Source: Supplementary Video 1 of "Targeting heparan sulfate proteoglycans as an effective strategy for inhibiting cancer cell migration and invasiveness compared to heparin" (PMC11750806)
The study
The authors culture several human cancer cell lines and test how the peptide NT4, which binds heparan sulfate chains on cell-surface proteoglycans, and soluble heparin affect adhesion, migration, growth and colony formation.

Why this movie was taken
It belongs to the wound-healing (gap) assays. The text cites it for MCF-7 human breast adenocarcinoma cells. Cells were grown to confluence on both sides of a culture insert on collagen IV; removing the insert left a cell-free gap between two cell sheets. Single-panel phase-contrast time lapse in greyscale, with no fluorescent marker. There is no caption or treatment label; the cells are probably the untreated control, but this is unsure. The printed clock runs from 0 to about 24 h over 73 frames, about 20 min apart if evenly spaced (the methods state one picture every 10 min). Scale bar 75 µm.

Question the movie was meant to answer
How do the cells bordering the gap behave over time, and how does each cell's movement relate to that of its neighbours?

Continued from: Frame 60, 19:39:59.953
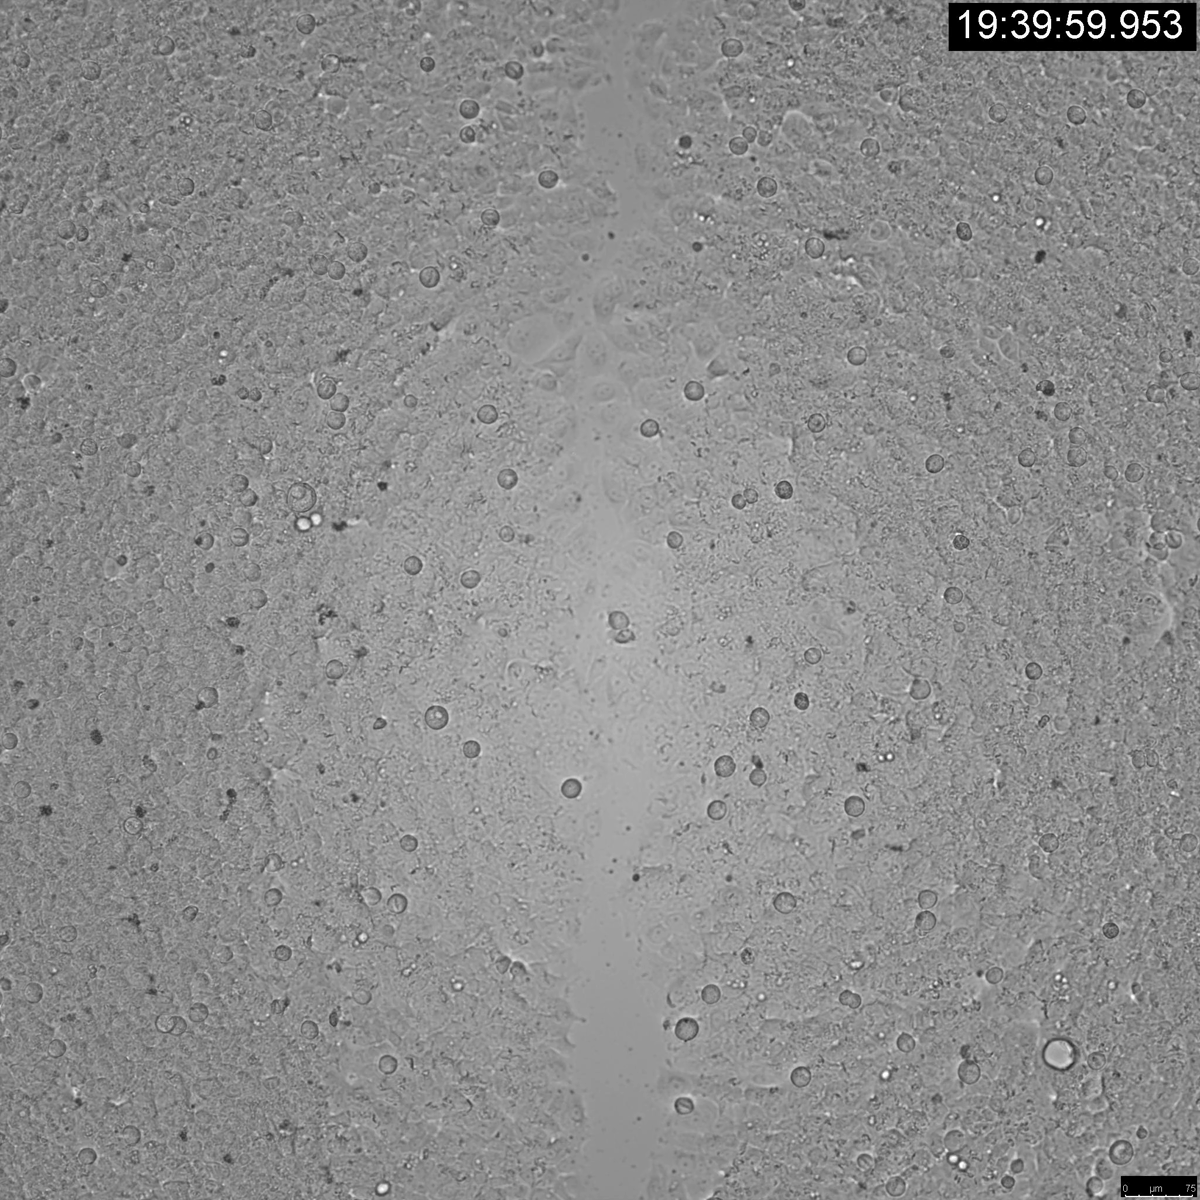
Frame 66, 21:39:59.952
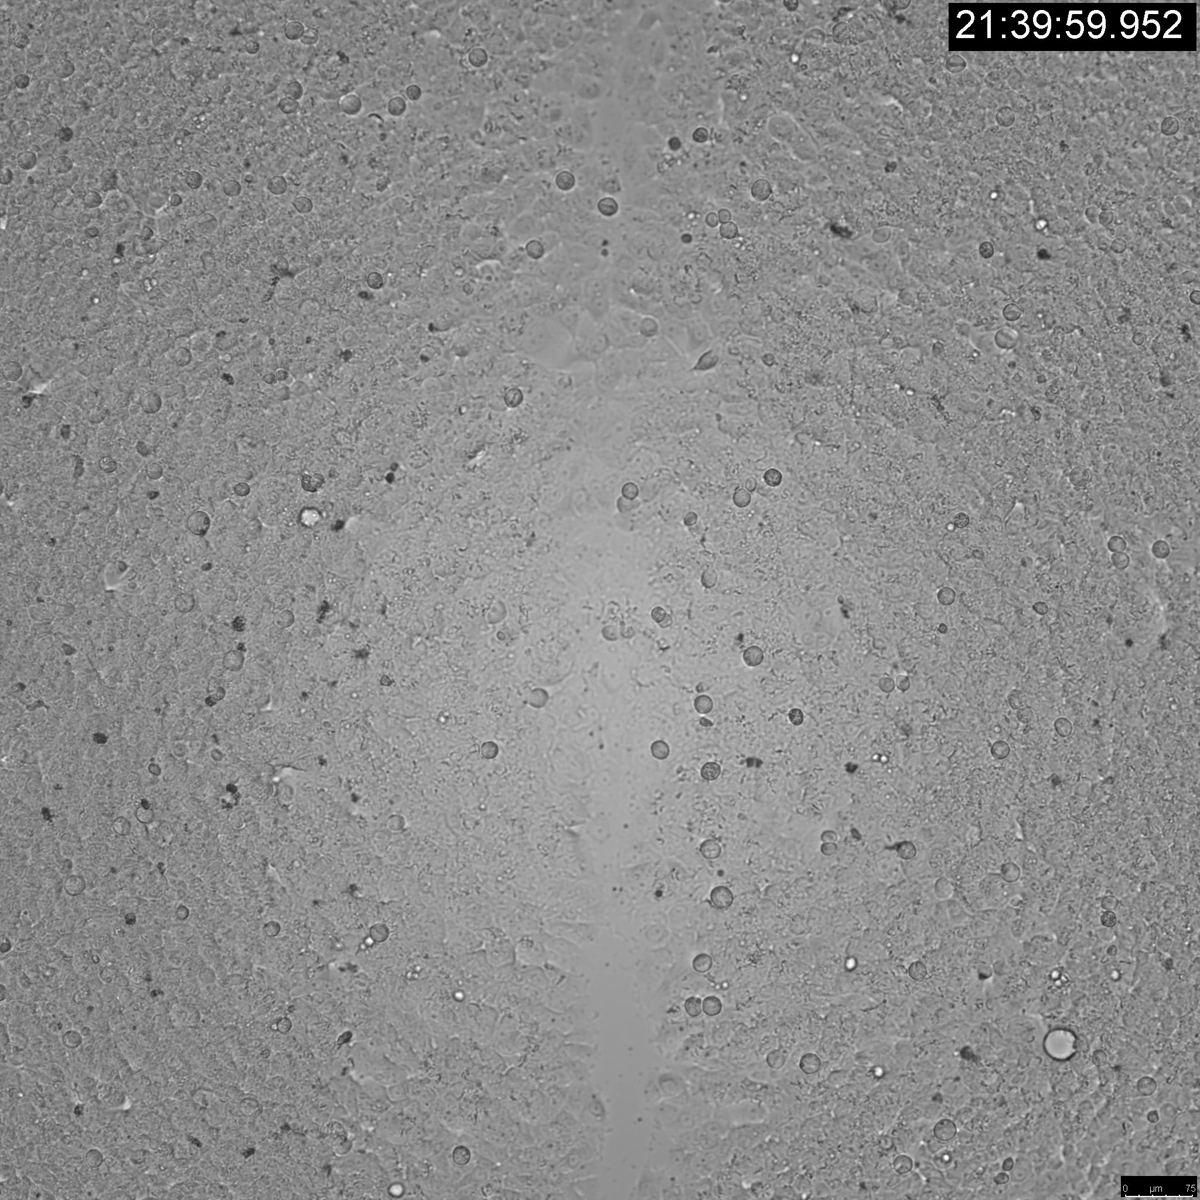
The two sheets are joining over a longer front, with contact apparently spreading along the border from the first meeting point rather than closing everywhere at once. Flat cell outlines now fill much of the upper-middle seam, the upper pocket is shrinking, and the lower channel narrows from about 83 to 62 µm, again more from the left. Cells near the seam slow to about 4-6 µm per hour, from 7-9 before contact, while the deeper rows keep creeping at 1-3. Slowing where cells meet, staying abreast without obvious overlap, is consistent with contact inhibition and new cadherin junctions, though neither is directly visible.

The persistent round cell at the left margin drifts forward about 10 µm, then flattens by 20:40 without clear daughters, after almost three hours round; it may have left mitosis without dividing or died. Its neighbour rounds up at 20:20, shows a plate-like bar until 21:20 and has flattened by 21:40. Beside the ragged body in the seam, the round cell becomes two smaller touching bodies at 20:20 and flattens by 20:40, and a cell just to its right, round since 20:00, becomes two by 21:40, so cells divide even where the fronts meet. Higher up the seam, two adjoining cells round up one after the other. No cell clearly migrates off alone.

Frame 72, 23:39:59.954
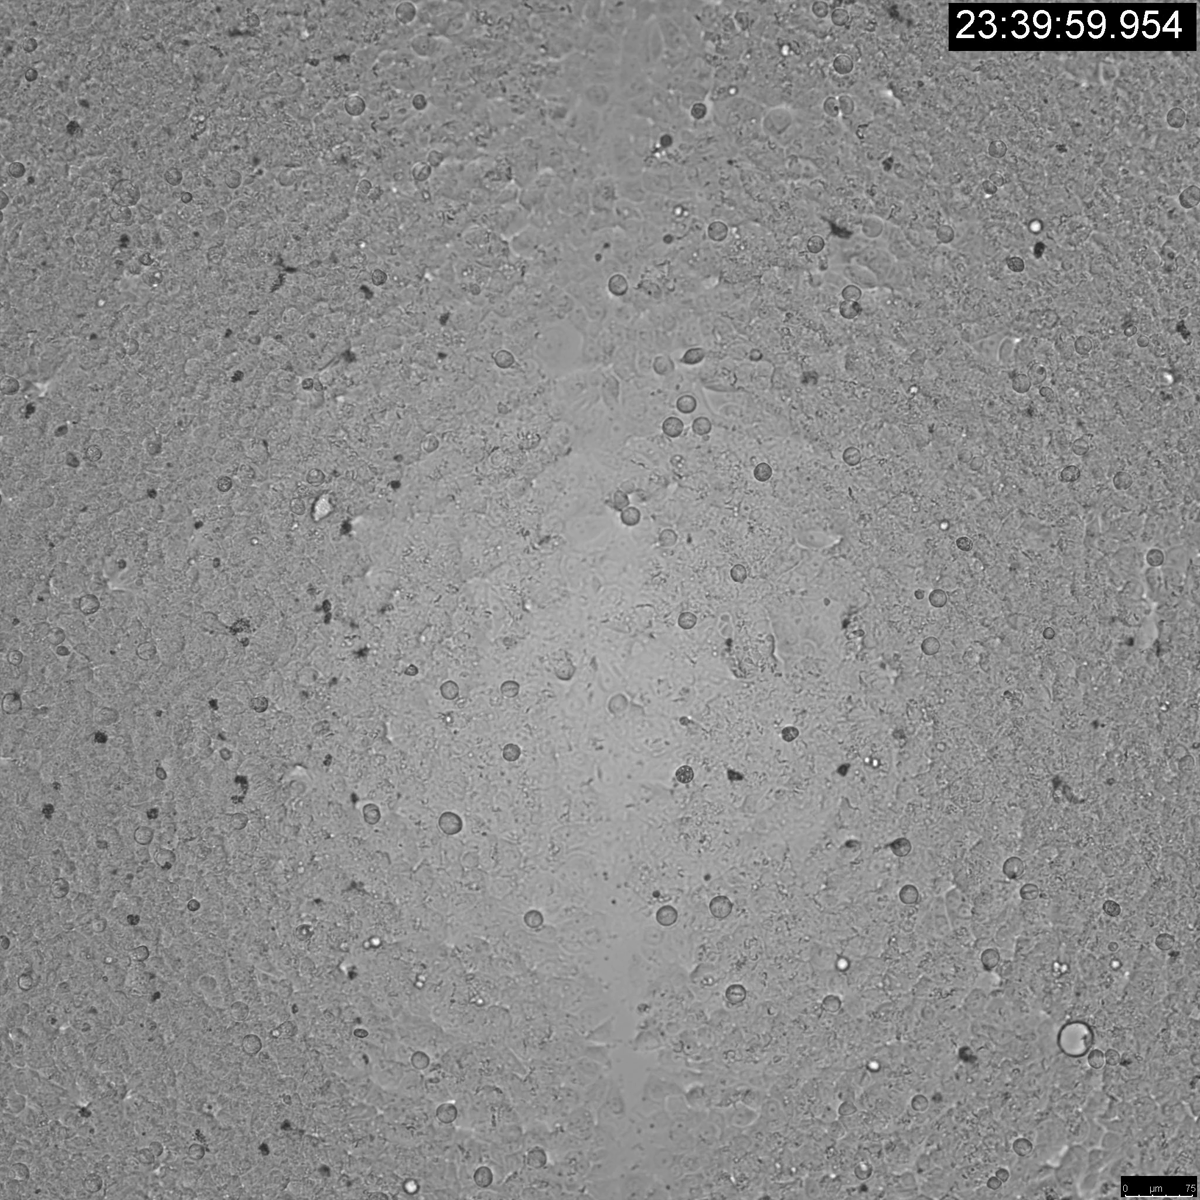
The two sheets are merging into one layer, with closure spreading along the seam from the earlier contacts. Cell outlines now fill most of the upper pocket, and the lower channel tapers to roughly 20-45 µm, still open near its bottom end. Abutting cells stay side by side without obvious piling up, consistent with new cadherin junctions and contact inhibition, though neither is labelled. Cells near the seam now flow at only about 3-5 µm per hour, little faster than cells 200-300 µm back at 2-4. The strong gradient from leaders to followers has thus flattened, as expected once few cells have a free edge to crawl from.

Cells still divide where the fronts meet: one beside the right margin becomes two small touching bodies by 22:00 and flattens by 22:20, while another in the seam does so at 23:20, flattening by 23:40. The pair just right of the seam that appeared at 21:40 flattens within 20 minutes, supporting its division. Higher up, the two cells that rounded up separately stay round for over an hour; then one turns ragged, so they may be delayed in mitosis or loosening. No cell clearly migrates off alone, supporting collective closure over the day.

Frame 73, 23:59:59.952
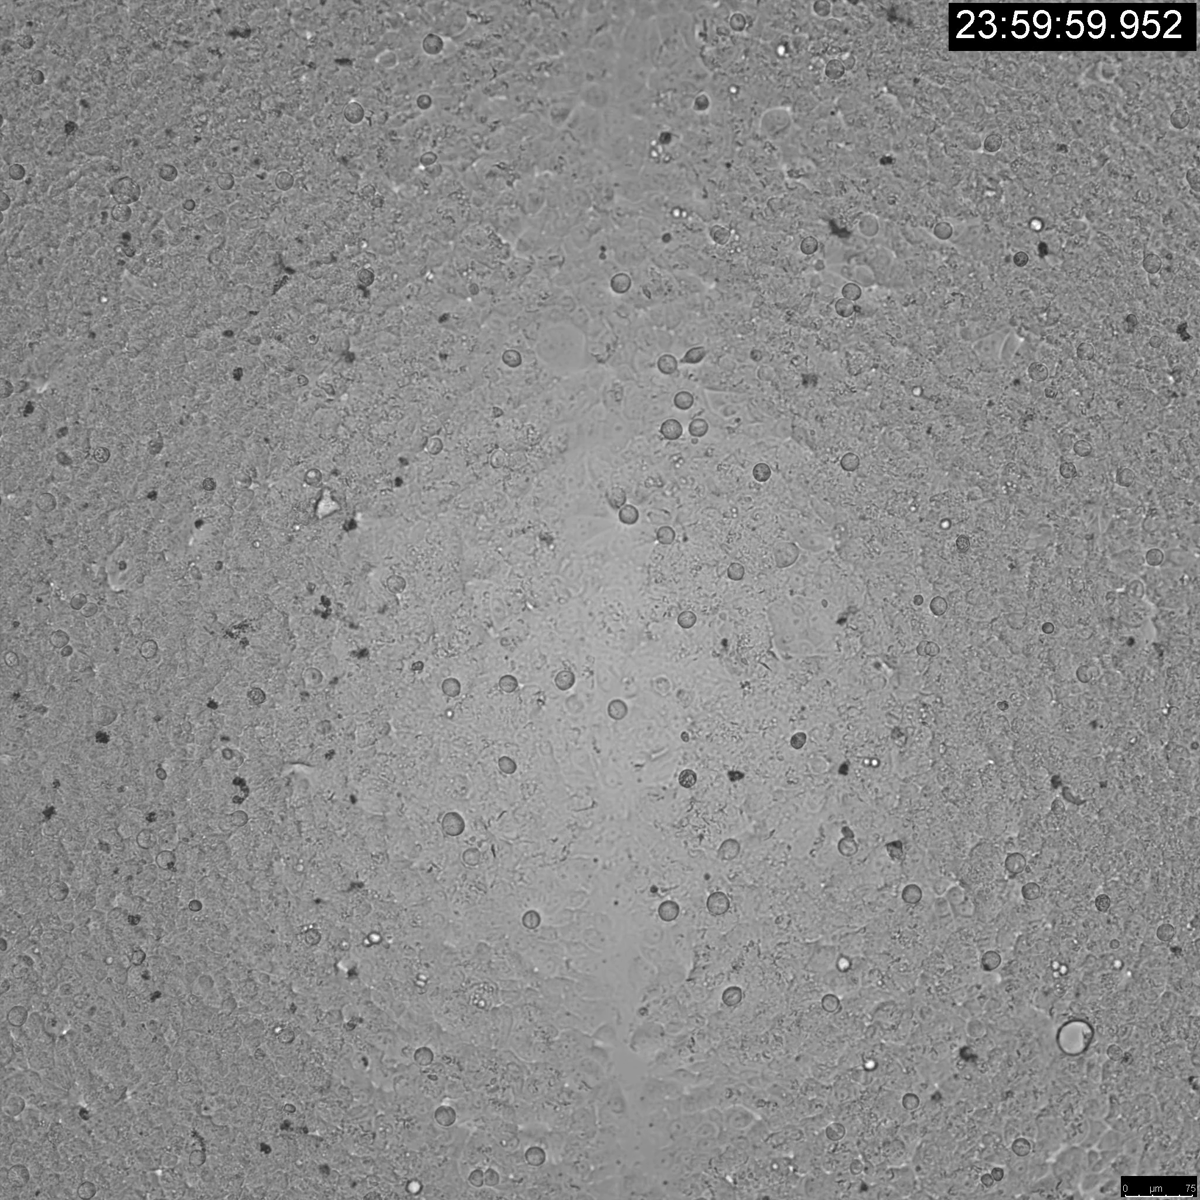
The joined sheets are finishing closure, and their cells are rounding up along the new seam even as the last gap narrows little. The lower channel loses at most a few micrometres in these 20 minutes and stays open as a thin strip near its bottom end, while landmarks deep in both sheets hold their places.

Along the lower-middle seam, two cells that were only partly rounded are now sharply round, as are two others just to the right of the seam higher up. They are probably entering mitosis, though loosening is possible. About 140 µm behind the left margin, one round cell gives way to two touching bodies, probably daughters. The older seam pair still has one round and one ragged body, so its fate stays unresolved.

Over 24 h, the border cells nearly closed a 500 µm gap as connected fronts, each averaging about 10 µm per hour. Neighbours moved together, followers moved less with depth, and no cell clearly left alone. Cadherin coupling fits this, but is not shown here.

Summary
MCF-7 cells closed the gap as two joined sheets, with border cells probably crawling on lamellipodia gripping collagen IV and drawing followers behind them. At 0 h about 500 µm separated the fronts. In the first 20 min the border cells mainly reorganised their edges: many left-hand spikes shortened and the straight right edge sprouted small protrusions. By 1 h 20 min both fronts were advancing with the nearest rows, and over the next few hours the movement spread rearward until cells 300-450 µm back were creeping too. Other epithelial sheets also pass motion back from a free edge (PMC7235313, PMC5990758).

Cells divided within the moving margin from 4:40 onward: several rounded up, showed a metaphase-like plate, became two touching daughters and respread. Rounded cells became common between about 9 and 17 h. The gap was about 137 µm wide at 14 h. The right-hand bulge met the left sheet by 19:40, contact spread along the seam, and cells there slowed. By 24 h only a thin lower strip remained. Each front averaged about 10 µm per hour, with local pauses and surges.

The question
Border cells advance while staying beside their neighbours, and none clearly leaves to migrate alone. The 3 h frame shows multicellular stretches moving together around a lagging notch. By 14 h the fronts are still continuous, and at 19:40 and 24 h they meet and merge without obvious piling up. Movement is graded: before contact, about 8-12 µm per hour at the border, 3-5 some 200-250 µm back and 1-3 beyond 300 µm, so the deepest rows in view shift only some 25-40 µm in a day. Along the border, neighbours about 40 µm apart share part of their speed changes, but the likeness is mostly gone by about 110 µm, so groups a few cells wide lead or lag together.

The movie answers clearly that migration is collective. It answers only partly how neighbours are coupled, because junctions, forces and actin are unlabelled. Steady, directed advance resembles untreated cells in the group's earlier PANC-1 assays, where NT4 made cells wander (PMC4891694), but with treatment unconfirmed this movie says nothing about NT4 or heparin.

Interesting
1. Rounded cells rise several-fold between 3 and 14 h, increase further until about 17 h, then stay common. At 12-14 h they seem denser 75-225 µm behind the margins than deeper. Spreading into free space may release cells into division, but fresh medium could act too, and deep round cells are harder to see. The increase is fairly sure, the cause is not. Mapping FUCCI and phospho-histone H3 against distance from the edge, with an ungapped control, would test this.

2. The left notch stalled until about 7 h 20 min, then caught up faster than its flanks. Neighbours may have towed it, or its own protrusion recovered. The delay is clear, the mechanism a guess. Ablating flanking cells, with traction and myosin imaging, would separate these.

3. Dark, irregular bodies are more numerous at 19:40 and 24 h than at 14 h, most densely some 300-400 µm from the seam. They may be dying cells extruded from crowded regions, or settled debris. My confidence in what they are is low. Live caspase-3 and propidium iodide reporters with confocal side views would tell.

